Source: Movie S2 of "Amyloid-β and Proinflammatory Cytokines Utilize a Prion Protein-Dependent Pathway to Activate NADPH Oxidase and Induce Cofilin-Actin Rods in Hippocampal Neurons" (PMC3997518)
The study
The authors use cultured hippocampal neurons to examine cofilin-actin rods, which are bundles of filaments containing cofilin and actin that can form in neurites under stress. They test how different stimuli, including proinflammatory cytokines such as TNFα, relate to these rods.

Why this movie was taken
It is part of the live-imaging experiments on rod dynamics. A dissociated hippocampal neuron (by the paper's default, embryonic day 18 rat) was infected for 48 h with adenovirus expressing cofilin(R21Q)-mRFP and treated with TNFα for 12 h. The medium was then replaced with fresh medium lacking TNFα. Red shows cofilin(R21Q)-mRFP, a mutant cofilin reporter that is seen diffusely in the cell and can incorporate into rods; the authors use it because it does not itself induce rods. Single panel, one colour, 31 frames, one every 2 min for 1 h. No clock or scale bar is visible in the supplied frames, and the scale is not given.

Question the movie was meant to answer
What happens to the distribution of the cofilin reporter, in the cell body and the neurites, during the hour after the medium change?

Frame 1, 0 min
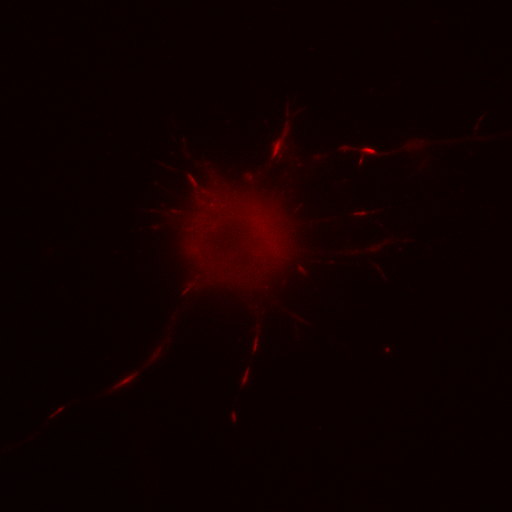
After 12 h of TNFα, this hippocampal neuron holds its cofilin reporter in two pools: a diffuse one filling the cell body and a concentrated one packed into rod-like structures along the neurites. Cofilin normally binds actin filaments and severs them, keeping growth cones and spines turning over, while phosphorylation on Ser3 holds much of it inactive. In other work, stress that dephosphorylates and oxidises cofilin lets it saturate actin filaments, which then bundle into rods. Rods lock up cofilin and actin and can obstruct transport along the neurite. TNFα is thought to promote this through reactive oxygen species made by NADPH oxidase.

Here, short, tapered, intense segments lie parallel to the neurite axis, several in series along the two processes leaving the lower side of the soma, with dim stretches between them. The brightest lies on the upper neurite, where a small side branch leaves it. Others sit in short processes around the soma and near neurite bases. This fits rods, though a single reporter cannot show their actin content, and some faint segments could be thin neurites. The soma is hazy, with a slightly dimmer centre that may be the nucleus, and shows no large rods.

Removing TNFα now tests whether the rods need continued stimulation. If they disassemble, their cofilin should return to the diffuse pool; if they are stable, they should persist. With another inducer, amyloid-β, most rods carrying this reporter shrank or vanished within 60 min of washout, with a half-life near 47 min (PMC3877059).

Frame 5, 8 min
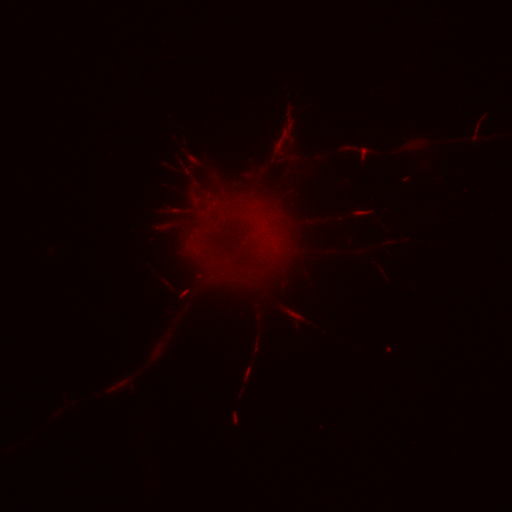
The neuron has not simply emptied its cofilin-rich structures since TNFα was removed. It is remodelling them one by one, within minutes, and the total area of concentrated neurite reporter is about the same at 8 min as at the start. In the long lower process, the most distal rod-like segment fades progressively to a faint trace and the next one inward dims, while the two outer segments of the shorter lower process persist. On the upper neurite, the intense segment shrinks to about half its area by 6 min, contracting into a compact node at its side branch, while the branch itself re-brightens. Reporter also builds up in several short processes around the soma, strongly in one just below it, and in a more distal side branch of the upper neurite.

Such opposite changes so close together argue against bleaching alone, though focus shifts may contribute. Probably some assemblies are losing cofilin by filament severing or unbinding while other actin structures recruit it. The somatic pool shows no clear rise, so net return is not evident. The short perisomatic processes change so quickly that some are probably motile, actin-rich filopodia, making my earlier rod reading there less secure.

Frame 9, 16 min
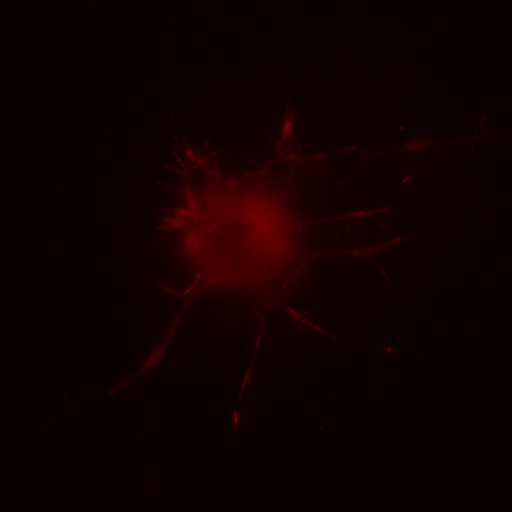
The neuron is now dispersing most of its brightest cofilin assemblies, and several seem to break up locally before fading; by 16 min the area of concentrated neurite reporter is about half its starting value. On the upper of two neighbouring short processes, facing away from the long lower neurite, the single compact segment splits into a string of spots by 10–12 min, then becomes a dim, extended line. The intense segment just below the soma holds until 10 min, then thins into a beaded streak reaching further out. Probably filaments are severed or cofilin unbinds, and the reporter spreads along the process. Sliding of bundle fragments could look similar.

The upper neurite's node dims steadily from 10 min to a faint remnant at 16, and the remaining rod-like segment of the long lower neurite fades to a small spot. The tip segment of the shorter one persists, so stability differs between assemblies. Recruitment in the upper neurite's two side branches was transient: the nearer peaks near 6 min and is faint by 12, the more distal peaks near 10 and has faded by 14. Processes around the soma splay and bend, supporting motile protrusions. The somatic pool still shows no clear rise, so released cofilin may be staying local or be too little to detect there.

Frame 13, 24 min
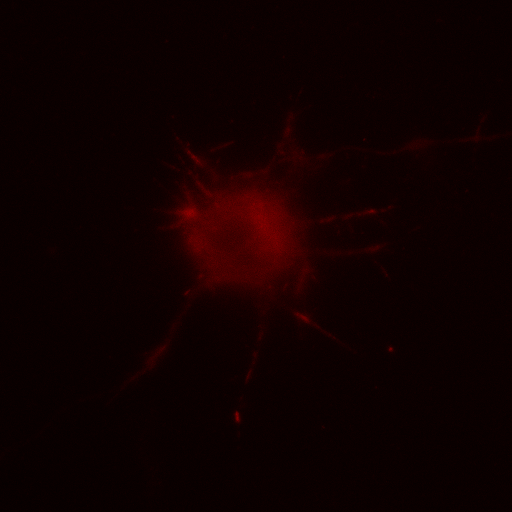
The neuron keeps losing concentrated cofilin from its neurites, to about a quarter of the starting area by 24 min, while the actin-rich structures around the soma turn over within minutes. In the upper neurite, the last spots smooth into an even, dim signal. The inner segments of the shorter lower neurite weaken, and the bent process at the base of the long one shrinks to a spot by 22 min. The shorter neurite's tip segment outlasts its neighbours, so it is the best candidate for a stable rod, probably more tightly bundled or poorly reached by disassembly factors.

Dispersal is not one-way. The beaded streak below the soma rejoins into a continuous segment by 20–22 min, then concentrates near its inner end; the upper of the two neighbouring processes gathers its string of spots back into a compact segment by 18–20 min; and the upper neurite's distal side branch brightens again at 18 and 22 min. My earlier reading of beading as break-up before fading was therefore too simple; cofilin may be redistributing along surviving filament bundles. Perisomatic processes straighten and reorient, and reporter gathers at one of their bases by 24 min, as expected of filopodial actin. The somatic pool is only about 5% brighter than at 16 min, too little to interpret alone. A brief loss of focus at 20 min exaggerates the dimming of thin processes.

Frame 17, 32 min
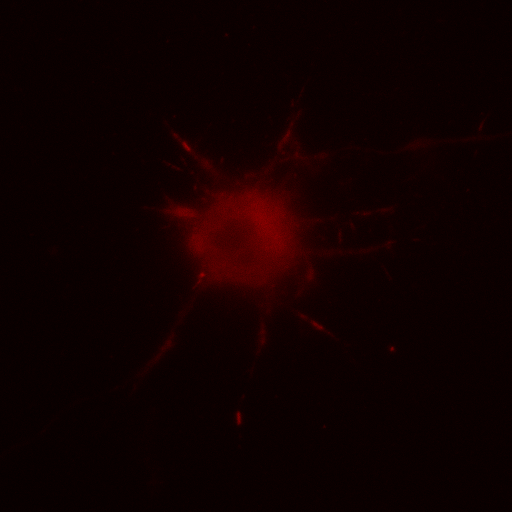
The neuron has finished most of its large-scale dispersal and now mainly rearranges the cofilin that stays on actin near the soma. The shorter lower neurite's tip segment keeps its place and is now lengthening slightly, by about a fifth, strengthening its case as a stable rod, while the stretch just inside it fades. That contrast within one neurite suggests local differences in bundling or cofilin regulation rather than a uniform response to TNFα withdrawal.

In the process below the soma, the concentrated reporter spreads outward by 30 min and peaks further along at 32, which supports redistribution along a surviving actin structure, by exchange or by bundle sliding. On the upper neurite, reporter briefly gathers again at 26–28 min where the lost segment's side branch had been, then disperses, so that site can still nucleate or bind labile actin. Beside the soma, the cluster of splayed protrusions condenses into one tapered process, with reporter extending outward from its base. Small cross-processes between two neighbouring ones become more distinct. Such speed fits filopodial actin assembly and turnover, probably with cofilin following the filaments.

The somatic pool now shows a real gain, about 15% above its starting brightness, with a more distinct dim centre. Small structures in the same frames stay about as sharp, so focus alone is an unlikely cause; returning cofilin or a rounding cell could explain it.

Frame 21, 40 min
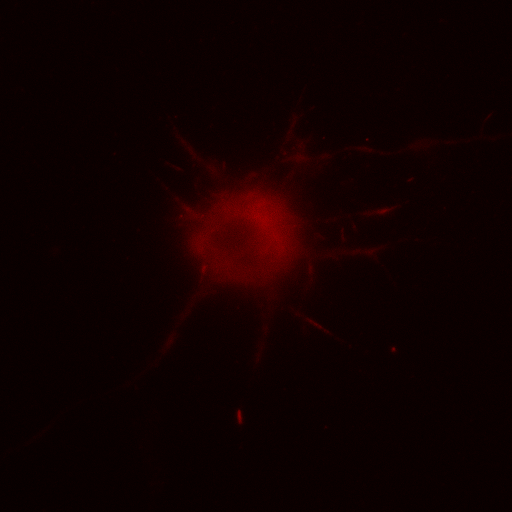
The neuron is still spreading cofilin out of concentrated assemblies, and one assembly clearly resists. The shorter lower neurite's tip segment stays in place at 40 min and gains signal, while the inner shaft carries only smooth, dim reporter. It is therefore probably a tightly bundled rod, still stable long after TNFα removal. After amyloid-β washout, one rod similarly enlarged while the others in that neuron shrank, and was presumed to have formed spontaneously (PMC3877059), so this one need not be TNFα-induced.

In the process below the soma, the reporter peak reaches the outer end at 34 min, then is lost by 36, leaving a thin, more even streak. The bright spot in the upper process on the long lower neurite's side also fades. In the long neurite itself, a faint distal segment briefly reappears around 36 min. The tapered process I described as condensed splits at 34 min, collapses by 38 and gives way to a thin, reoriented one, so that condensation was only a transient state of motile protrusions. Opposite it, one process concentrates reporter near its end while its neighbour forks, probably through local actin assembly.

The upper neurite becomes more continuously labelled, consistent with cofilin spreading through its shaft, though focus may contribute. The somatic pool keeps rising, to about 25% above its start, and its cytoplasm brightens more than its dim centre, as expected of reporter held mainly outside the nucleus.

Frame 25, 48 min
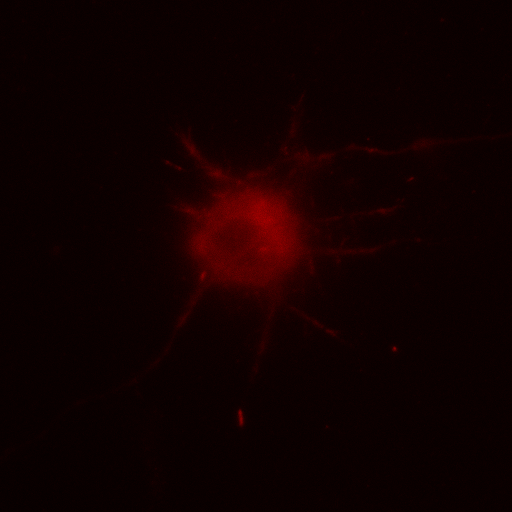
The neuron has passed from losing cofilin assemblies to shuffling a smaller residue, while the shorter lower neurite's tip segment does not dissolve but grows. It stays in place and is about a fifth longer at 48 min than at 40, as expected of a rod that resists severing and still takes up cofilin, though a loosening or tilting bundle could also lengthen. The spot at the base of the long neurite also survives, looking more compact by 46 min, so it may be a second stable assembly.

Elsewhere, cofilin still appears to move with labile actin. In the process below the soma, the reporter peak shifts outward again by 48 min, repeating the earlier cycle and favouring exchange or sliding along a lasting bundle. The concentrated reporter in one of the two neighbouring processes weakens, and the other loses its fork by 42 min. Beside the soma, a thin protrusion broadens at 44, then narrows and reorients, like a motile, actin-rich protrusion.

The upper neurite dims at 44 and recovers, so focus may explain the continuity I attributed to spreading. The somatic pool continues to rise, to about 32% above its start, in a more compact profile that probably includes some cell rounding. By 48 min a small bright spot stands out beside the dim centre; it could be a new aggregate, reporter in a vesicle, or a structure entering focus.

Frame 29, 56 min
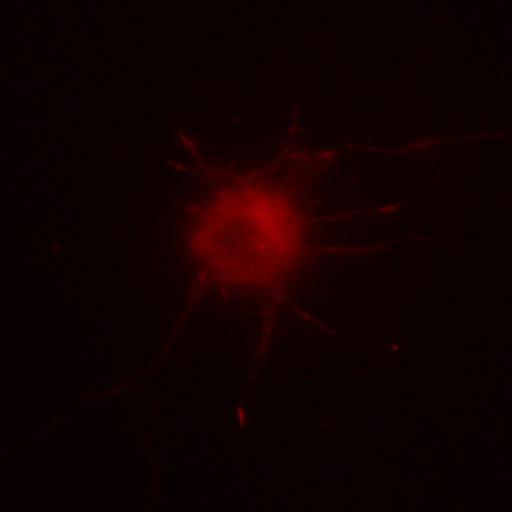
The neuron has settled into a plateau: one rod endures and lengthens while the remaining concentrated cofilin no longer falls overall but keeps shifting among labile actin structures. The shorter lower neurite's tip segment stays in place and is about a tenth longer at 56 min than at 48, so nearly an hour without added TNFα has not dissolved it. The spot at the base of the long neurite is sharp at 50 min but fainter from 52, which weakens my suggestion that it is a second stable assembly, though focus could contribute.

In the process below the soma, the reporter peak returns inward by 52 min, evens out at 54 and is again stronger inward at 56. This back-and-forth argues against steady outward transport and fits repeated actin remodelling or cofilin exchange. One of the two neighbouring processes regains concentrated reporter near its end from 52 min, and the upper neurite's base brightens at 54–56, probably through local recruitment. A short protrusion becomes distinct beside the long neurite's base at 56.

The somatic pool is now about 40% brighter than at the start, and the small spot beside its dim centre persists in every frame, so it is not a flicker.

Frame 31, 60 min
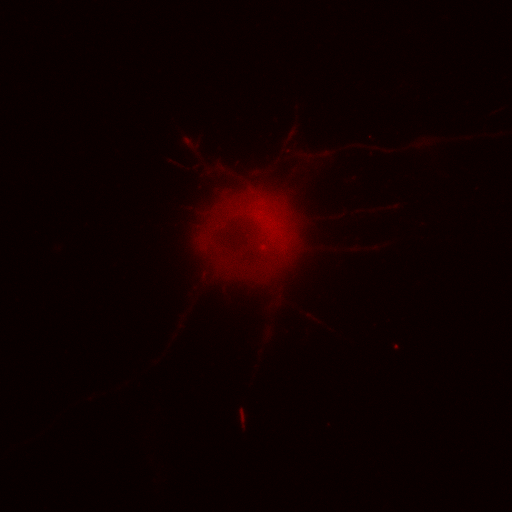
The neuron ends the hour with about nine-tenths of its concentrated neurite cofilin dispersed, one rod-like assembly enlarged, and labile actin still remodelling. The shorter lower neurite's tip segment remains intense and is now about twice its starting length, extended at both ends, so persistence without added TNFα is possible for some rods, probably those with tightly packed filaments.

Elsewhere, one of the two neighbouring processes loses its concentrated end by 58 min and becomes thin and even. The local recruitment I suggested at the upper neurite's base was brief: it fades by 60 while the adjoining side branch brightens. In the process below the soma, the peak moves outward at 58 and back inward at 60, again favouring exchange or actin remodelling. The process on the long neurite's side shows a forked end, as motile protrusions do.

The soma holds its gain of about 40% in brightness, and the spot beside its dim centre is brighter at 60 min. This gain fits cofilin returning to the diffuse pool, but transfer was not followed, and rounding or new reporter synthesis could add to it. Bleaching cannot brighten the soma or enlarge the rod, so it is not the main cause of the redistribution. Without a neuron kept in TNFα, dispersal still cannot be attributed to its removal alone.

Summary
Cofilin exchanges between a diffuse pool and actin filaments. In other work, stress lets it saturate filaments, which bundle into rods. At 0 min, after 12 h of TNFα, this neuron holds reporter in its soma and in many intense neurite segments. For 8 min these are remodelled with little net loss. By 16 min the upper neurite's bright segment and both main segments of the long lower neurite have largely dispersed, some after breaking into spots, and concentrated reporter covers about half its starting area. It covers about a quarter by 24 min and a tenth by 60. Some sites re-form briefly, so dispersal is not one-way. Short processes around the soma split, reorient and gain or lose reporter throughout, probably as actin-rich protrusions.

Two pools gain. The shorter lower neurite loses its inner segments but keeps its tip segment, which roughly doubles in length, mostly after 32 min. The soma changes little for about 20 min, then brightens steadily to about 40% above its start by 56–60 min, more around its dim, probably nuclear, centre than in it.

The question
In this neuron, cofilin reporter leaves many concentrated neurite segments, the shafts become dim and more even, and the cell body brightens, while one rod-like segment remains and lengthens. The 8, 16 and 24 min frames show the main loss, 32 min the first clear somatic gain, and 60 min the end state. The loss is faster than the roughly 47 min half-life reported for rods after amyloid-β washout (PMC3877059), perhaps because some segments here are labile actin rather than mature rods.

Bleaching cannot produce the somatic rise, and a fixed speck that barely brightens argues against illumination or focus as its main cause. It fits released cofilin returning to the diffuse pool, but transfer was not tracked. The soma gains more signal than the sharp neurite structures visibly lose, so rounding, reporter from beyond the field or new synthesis probably contributes.

The movie therefore answers where the reporter ends up, but not the route. With one cell and no neuron kept in TNFα, it cannot show that withdrawal caused dispersal.

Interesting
1. The surviving rod elongates at both ends while reporter fades from the shaft just inside it. It may capture cofilin and actin, or its bundle may loosen or tilt into focus. One rod also enlarged after amyloid-β washout while others in the same neuron shrank, and was presumed spontaneous (PMC3877059). I am confident of the lengthening, unsure of the cause. Photobleaching the rod and imaging labelled actin alongside would separate growth from rearrangement.

2. A small bright spot appears in the soma beside the dim centre by 48 min, persists in every later frame and is brightest at 60. Similar somatic puncta occur in the companion movie of a neuron in TNFα, so it need not reflect washout. It could be a new cofilin-actin aggregate, reporter in a lysosome, or a structure entering focus. I am confident that it persists, unsure what it is; z-stacks with a lysosome dye and fixed actin and cofilin staining would help.

3. In the process below the soma, the reporter peak moves outward and back between 24 and 60 min. Cofilin may exchange along a lasting bundle, or the bundle may slide. I am fairly sure of the movement; photoactivated cofilin with labelled actin, with and without jasplakinolide or myosin inhibition, would distinguish these.

